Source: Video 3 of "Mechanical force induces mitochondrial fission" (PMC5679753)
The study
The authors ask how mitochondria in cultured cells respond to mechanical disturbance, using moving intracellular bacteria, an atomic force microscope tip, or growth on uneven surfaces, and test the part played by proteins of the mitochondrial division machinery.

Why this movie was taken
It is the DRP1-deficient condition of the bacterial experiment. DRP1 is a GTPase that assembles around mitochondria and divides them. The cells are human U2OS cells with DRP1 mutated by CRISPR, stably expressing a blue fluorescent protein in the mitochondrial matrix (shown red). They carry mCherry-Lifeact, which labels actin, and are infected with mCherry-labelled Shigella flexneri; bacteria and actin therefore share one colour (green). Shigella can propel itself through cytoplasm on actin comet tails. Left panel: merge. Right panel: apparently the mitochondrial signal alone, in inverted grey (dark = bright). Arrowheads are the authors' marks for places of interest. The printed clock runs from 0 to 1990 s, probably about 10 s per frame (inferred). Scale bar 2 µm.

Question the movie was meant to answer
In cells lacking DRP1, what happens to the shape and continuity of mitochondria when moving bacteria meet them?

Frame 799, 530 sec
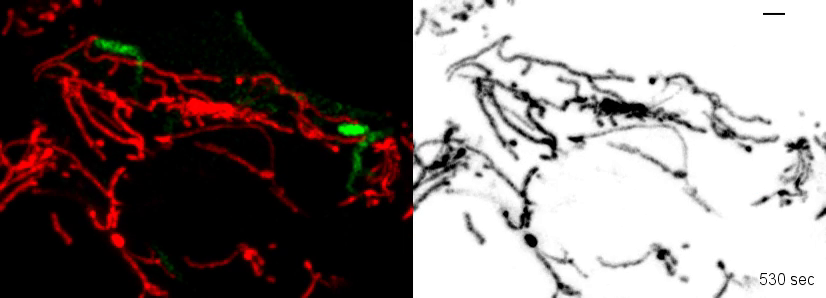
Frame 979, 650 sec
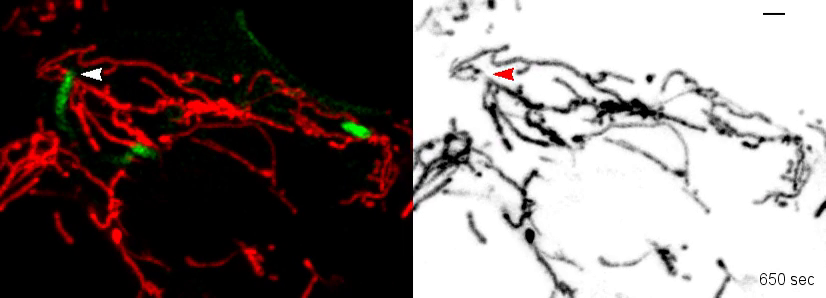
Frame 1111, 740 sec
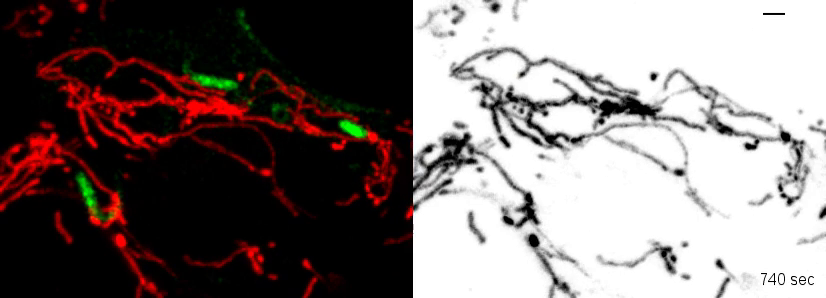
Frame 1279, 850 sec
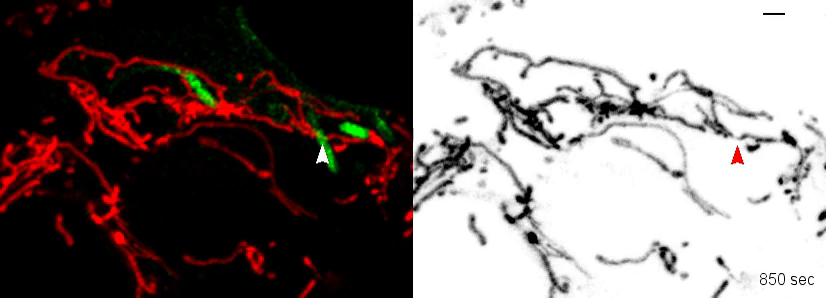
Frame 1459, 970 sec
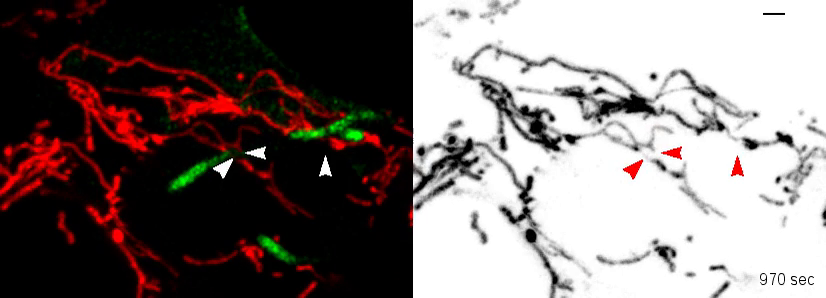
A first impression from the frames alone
The best lasting break falls in a thin bridge that had formed only minutes earlier. Seen: the arc is absent at 450 s. It is present by 510 s, with no tail on it, as a very thin tubule ending on a small node of the mitochondrion over the nucleus. It persists to 850 s. The notes place the lasting parting on this descending arm at 880 s, with the bacterium about 4 µm away; its free end is curled at 910-970 s. The notes treat the bridge (Note 8) and the broken arm (Note 12) separately, but they look like one structure about 6 min old. Inference: the failure may be release of a young contact, or rupture of a thin motor-pulled tubule, and not scission of a mature mitochondrion. That would weaken the only convincing DRP1-independent break. Alternatively, thin bridges may be where remote tension is released.

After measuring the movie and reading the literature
A six-minute-old thin mitochondrial bridge snaps when stretched
In one cell lacking the usual mitochondrial cutting protein, the single break the authors marked (1 of 1) falls in a thin mitochondrial thread that had appeared about six minutes earlier, and it happens as a bacterium 4 µm away pushes in the far end of the same thread; that the push caused the break is not tested.

First, what cannot be shown. This is one event in one cell, imaged every 10 s with a matrix label only. Whether the stretch caused the break, whether motors pulled the tubule out, whether the two mitochondria shared matrix, and whether the outer membrane parted are all untested.

Cells lacking DRP1 cannot readily divide their mitochondria, and the source paper uses this movie to show that tubules hit by bacteria thin and recover. Its legend admits one exception: a DRP1-independent fission at 860 s, away from the bacterium. The question is what kind of tubule broke.

It was a young one. Until 490 s nothing is visible between the tubule under the dense cluster and the mitochondrion over the nucleus. At 500 s a faint thread hangs down about 2.5 µm; by 510 s it has passed the bright node and meets the fragment beyond. No bacterium or actin tail was near. The thread is present in 37 of 37 images to 870 s, so it is the same structure that later parts.

At 870 s a bacterium dents the far end of the arc while the arm is whole. At 880 s the dent is deep and the arm has a 1.1 µm gap, 4.1 µm from the bacterium. Staying continuous would have needed up to a third more length, if the other anchor did not slip. The ends draw apart, a stub remains for about two minutes, and the upper end has not rejoined by 1990 s.

Release of a fresh contact at the node fits poorly: the gap is 1-2 µm above it. Rupture of a stretched thin tubule fits better. The gap also opens at the spot dimmest on average since the thread formed (0.77 of the mean; the minimum in 29 of 37 images, elsewhere in 8). That spot lies just behind the tip seen at 500 s, so an old seam remains possible.

Evidence against: the arm did not dim overall before parting. A matrix gap near the node at 470-500 s closed again, so gaps alone do not prove fission. A second young bridge lasted at least 11 minutes. No young-bridge break was seen in sampled frames of four other movies, while an older tubule in Video 8 parted outside the force ring.

The kind of event is known: tail-autotomy fission describes thin pulled tubules that disconnect within their length, with some left after DRP1 knockdown. What is left is a modest point: the paper's one marked exception occurred in a newly formed, stretched thread, so it is weak evidence for DRP1-free division of mature mitochondria.

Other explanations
1) Release of a young fusion contact. At the node: against, since the gap is 1.1-2.2 µm above it, a stub stays below, and the tubule ran past the node by 510 s. A seam at the dim spot, just behind the tip seen at 500 s, is not excluded. 0.18. 2) Matrix gap with outer membrane still whole. The paper shows continuous matrix-free stretches at high MFF, and the distal fragment of this same mitochondrion showed a matrix gap at 470-500 s that closed by about 510-550 s with no bacterium there, so gaps alone are not proof of fission. Against: here the ends draw apart from 1.1 to 2.6 µm in 10 s and do not rejoin by 1990 s. 0.15. 3) Coincidental spontaneous break: against is the timing, but n=1. 0.08. 4) Focus change or another tubule: against, both ends and the node stay sharp and the arm is seen in 37 of 37 images. 0.04.

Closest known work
PMC10998583 (opened; passages and one long section): tail-autotomy fission, a thin tubule pulled out by tensile force that then disconnects at its base or within the tubule, in U2OS and other cells. DRP1 knockdown lowers it without abolishing it (8.7 against 46.2 x10^-3 min^-1 µm^-2). Same: thin extended tubule, then parting within it. Differs: free tails, force from motors; here a tubule running between two mitochondria, DRP1-mutant cell, late displacement by a bacterium. Left as new: only this setting and the reading of the source paper's own exception. PMC3359327 (opened, passages): fusion followed by fission is common with short lifetimes, in normal cells without applied force. PMC7478960 (abstract only): KIF5B-driven dynamic tubulation. PMC4650629 (Wang 2015) could not be opened. PMC5679753 (source, opened).

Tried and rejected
Spliced or repeated frames: regular steps, about 15 file frames per image. Arc out of focus before 500 s: no trace at 480-490 s at strong contrast. Actin or a bacterium building the arc: green at background. Green of 199 at 860-880 s is the cyan arrowhead, ignored. Contour length at 800 s (10.41 µm) was a mis-route, discarded. Measurements against my reading: no fall in the arm's mean before parting; the dim spot is not the minimum in 8 of 37 images; a different bacterium was 4.3-4.7 µm from the break site at 810-850 s without a break, though not touching the arc, so distance alone says nothing; second bridge survived at least 11 min; reversible matrix gap nearby at 470-500 s; older tubule parting in Video 8.

